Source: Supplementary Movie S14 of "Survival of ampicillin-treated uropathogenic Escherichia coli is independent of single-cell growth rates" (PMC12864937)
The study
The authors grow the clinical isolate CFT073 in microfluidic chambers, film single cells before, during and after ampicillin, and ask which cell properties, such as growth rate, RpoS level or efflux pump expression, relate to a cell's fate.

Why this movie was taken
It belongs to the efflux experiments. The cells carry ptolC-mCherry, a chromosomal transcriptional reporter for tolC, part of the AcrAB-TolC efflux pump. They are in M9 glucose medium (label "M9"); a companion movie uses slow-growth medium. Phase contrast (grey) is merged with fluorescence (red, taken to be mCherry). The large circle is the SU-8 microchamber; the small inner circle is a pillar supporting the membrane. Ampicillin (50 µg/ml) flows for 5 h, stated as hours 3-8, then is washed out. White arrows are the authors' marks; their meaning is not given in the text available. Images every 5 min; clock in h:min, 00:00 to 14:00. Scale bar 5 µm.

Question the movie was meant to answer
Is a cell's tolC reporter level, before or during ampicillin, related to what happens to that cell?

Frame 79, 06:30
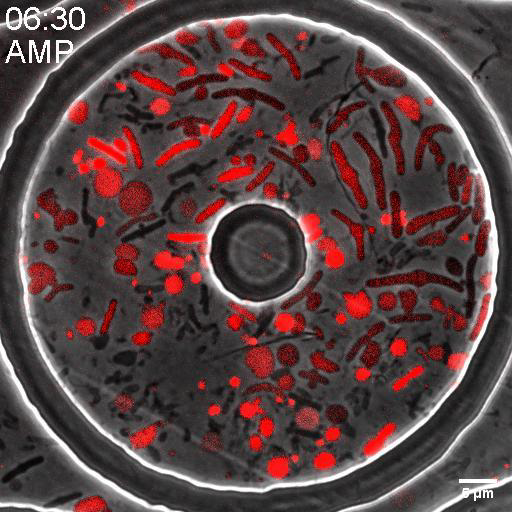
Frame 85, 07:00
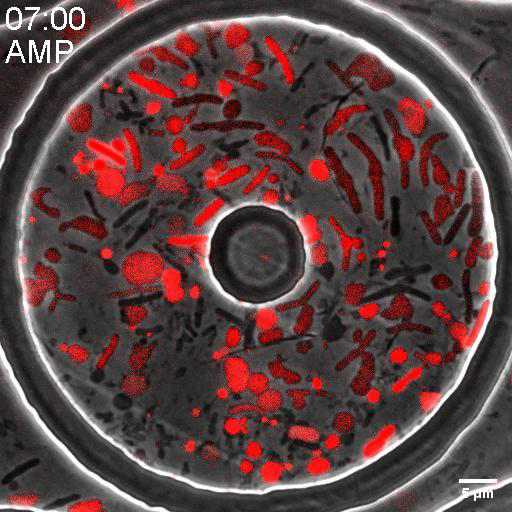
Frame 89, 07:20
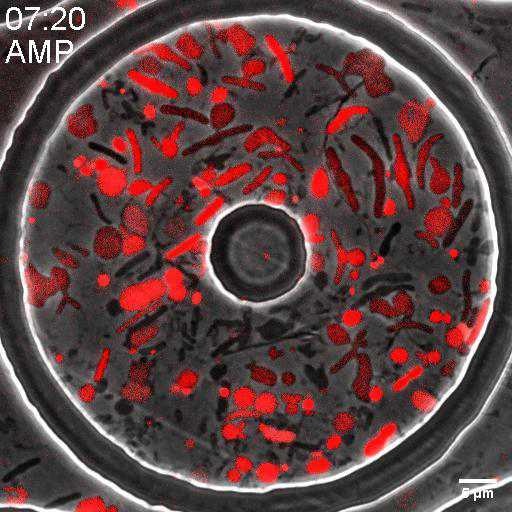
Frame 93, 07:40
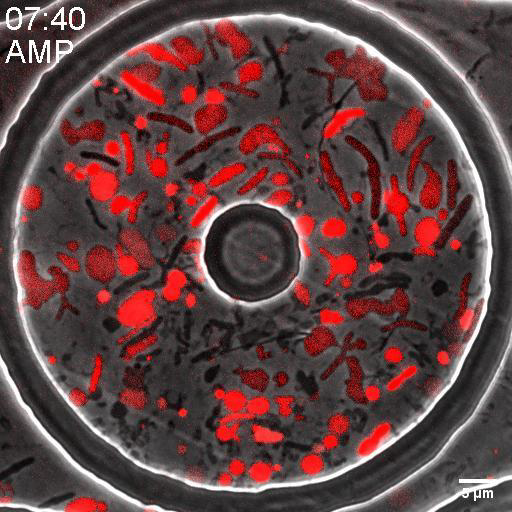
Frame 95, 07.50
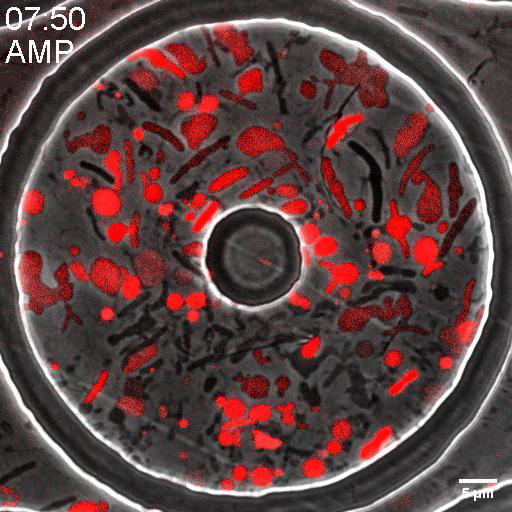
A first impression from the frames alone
All regrowth traces to dim, irregular bodies that kept enlarging in ampicillin, then broke into pieces and regained rod shape. Seen: a few dim, shapeless bodies enlarge with ampicillin flowing and keep a nearly constant reporter per area. After washout they pinch into smooth pieces (about 08:45-09:50). The pieces lengthen into bent, wavy or branched forms (10:30-11:10) and then become regular rods doubling near the pre-drug pace. Non-growing intact rods, the classic persister candidates, give no visible colony here. Known: wall-deficient E. coli can grow and divide irregularly, usually in osmoprotective medium. Inference: in this chamber the productive survivor state is growing and wall-damaged rather than dormant, perhaps helped by the shallow chamber squeezing the cells and limiting swelling. This is striking because no osmoprotectant is mentioned for the M9.

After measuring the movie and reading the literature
Bacteria regrow from fragments of drug-swollen bodies
In this chamber the four main regrowing colonies start from pieces of swollen, misshapen bacteria, some of which could be seen growing in ampicillin; the source paper and an earlier study already describe this, and other movies of the set show regrowth from ordinary rods too.

What was not shown comes first. The claim that all regrowth came from dim lobed bodies needs full backward tracing; it reached only 94 of 165 objects at 12:00, with one clear mis-assignment. Wall loss and help from confinement cannot be tested on these movies. A regrowth pace near the pre-drug pace came out against the claim (about 42 min before, about 84 min after, the latter biased).

What is seen is real. At about 05:15-05:45 some rods under ampicillin push out a side bulge while the old rod persists as an arm. Two bodies could be followed growing in drug: the left-wall one from 9 to 34 um2, the right-hand one from 12 to 18 um2 after a dip to 10. After washout the bodies pinch into pieces, which become bent or branched and then rods. By eye, 4 of 4 main colonies begin at such bodies.

Several observations narrow the wording. The left-wall and right-hand main lobes, and a non-founding upper-right lobe, are lost after washout. One productive arm stayed rod-width. One dim piece became bright, and reporter per area drifted by up to about a third in the bodies measured. Only 2 of 6 bright elongated candidates were tracked cleanly; they did not grow, but another lengthened from 4.3 to 5.2 um during drug before merging.

Of five other movies opened, S6 and S12 repeat the route. S8 and S1 regrow from a small non-growing cell and a rod, and S6 also from a rod pair; S15 was unresolved. The route is therefore one of several.

The best explanation is L-form-like survival of growing, wall-damaged cells. The shapes support it; the wall state is inferred.

The source paper already reports amoeboid L-form shapes, fragmentation, regrowth of some fragments through irregular forms to rods, lysis of others, and a possible device role. Figure 6, the figure of this experiment, was opened; the other main figures and the supplementary figure images were not, since the calls were used up. Umetani and colleagues (PMC12074638) reported the same in K-12, in 0.8 um chambers and M9, including regrowth from left-behind parts.

Nothing established here is left as new. The remaining idea, that the main lobe dies while small remnants live, stands at 2 yes, 1 no and 1 unresolved in this chamber, plus one case each in S6 and S12. That is too few for a rule.

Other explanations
1) Flattening in the 0.8-1 um chamber makes the lobed shapes without wall loss. For: chamber height and the authors' own caveat. Against: shapes appear only after drug, as bulges from rods. As sole cause 0.1; as contributor about 0.5; untested.
2) Non-growing rods seed colonies. For: happens in S8; about 34 untraced objects here. Against: 4 of 4 main colonies start at fragments by eye; 2 of 2 cleanly tracked bright rods did not grow. Main colonies 0.03; some minor contribution 0.15.
3) Immigrant cells. Against: onset is continuous with local fragments. Main colonies 0.03.
4) Ineffective drug. Against: many cells lyse during the drug period. 0.02.

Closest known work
Nearest, opened by passages: PMC12074638 (Umetani et al., eLife 2025). Same: E. coli, ampicillin, 0.8 um membrane-covered chambers, LB and M9, growing survivors with L-form-like growth and fission, rod recovery, regrowth from left-behind cell parts (Videos 8, 10). Differs: K-12 strains, not CFT073; no tolC reporter. Left as new after it and the source paper: nothing established.
PMC9603335 (opened by passages): clinical E. coli switch to L-forms and back; differs in meropenem and osmoprotective medium.
PMC7991099 (abstract only): imaging of E. coli rod to L-form and back; penicillin G, hypertonic.
PMC12880740 (abstract only): clinical Enterobacterales recover from meropenem spheroplasts.

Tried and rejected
Component tracking merged neighbours after frame 92; redone with a bright-body mask and boxes. Red-mask area after washout was flat (10,755 to 11,578 px, frames 121-149) and phase-dark area before drug went negative; both fail as growth measures. Object counts include debris; whole-chamber counts rose even more slowly (152 to 456, frames 135-167). Combined-mask area in a check gave about 66 min doubling before drug, slower than the 42 min from counts. Automated roots were wrong for the below-pillar colony, replaced by eye tracing. Frequency over many chambers cannot be tested: one chamber per movie.

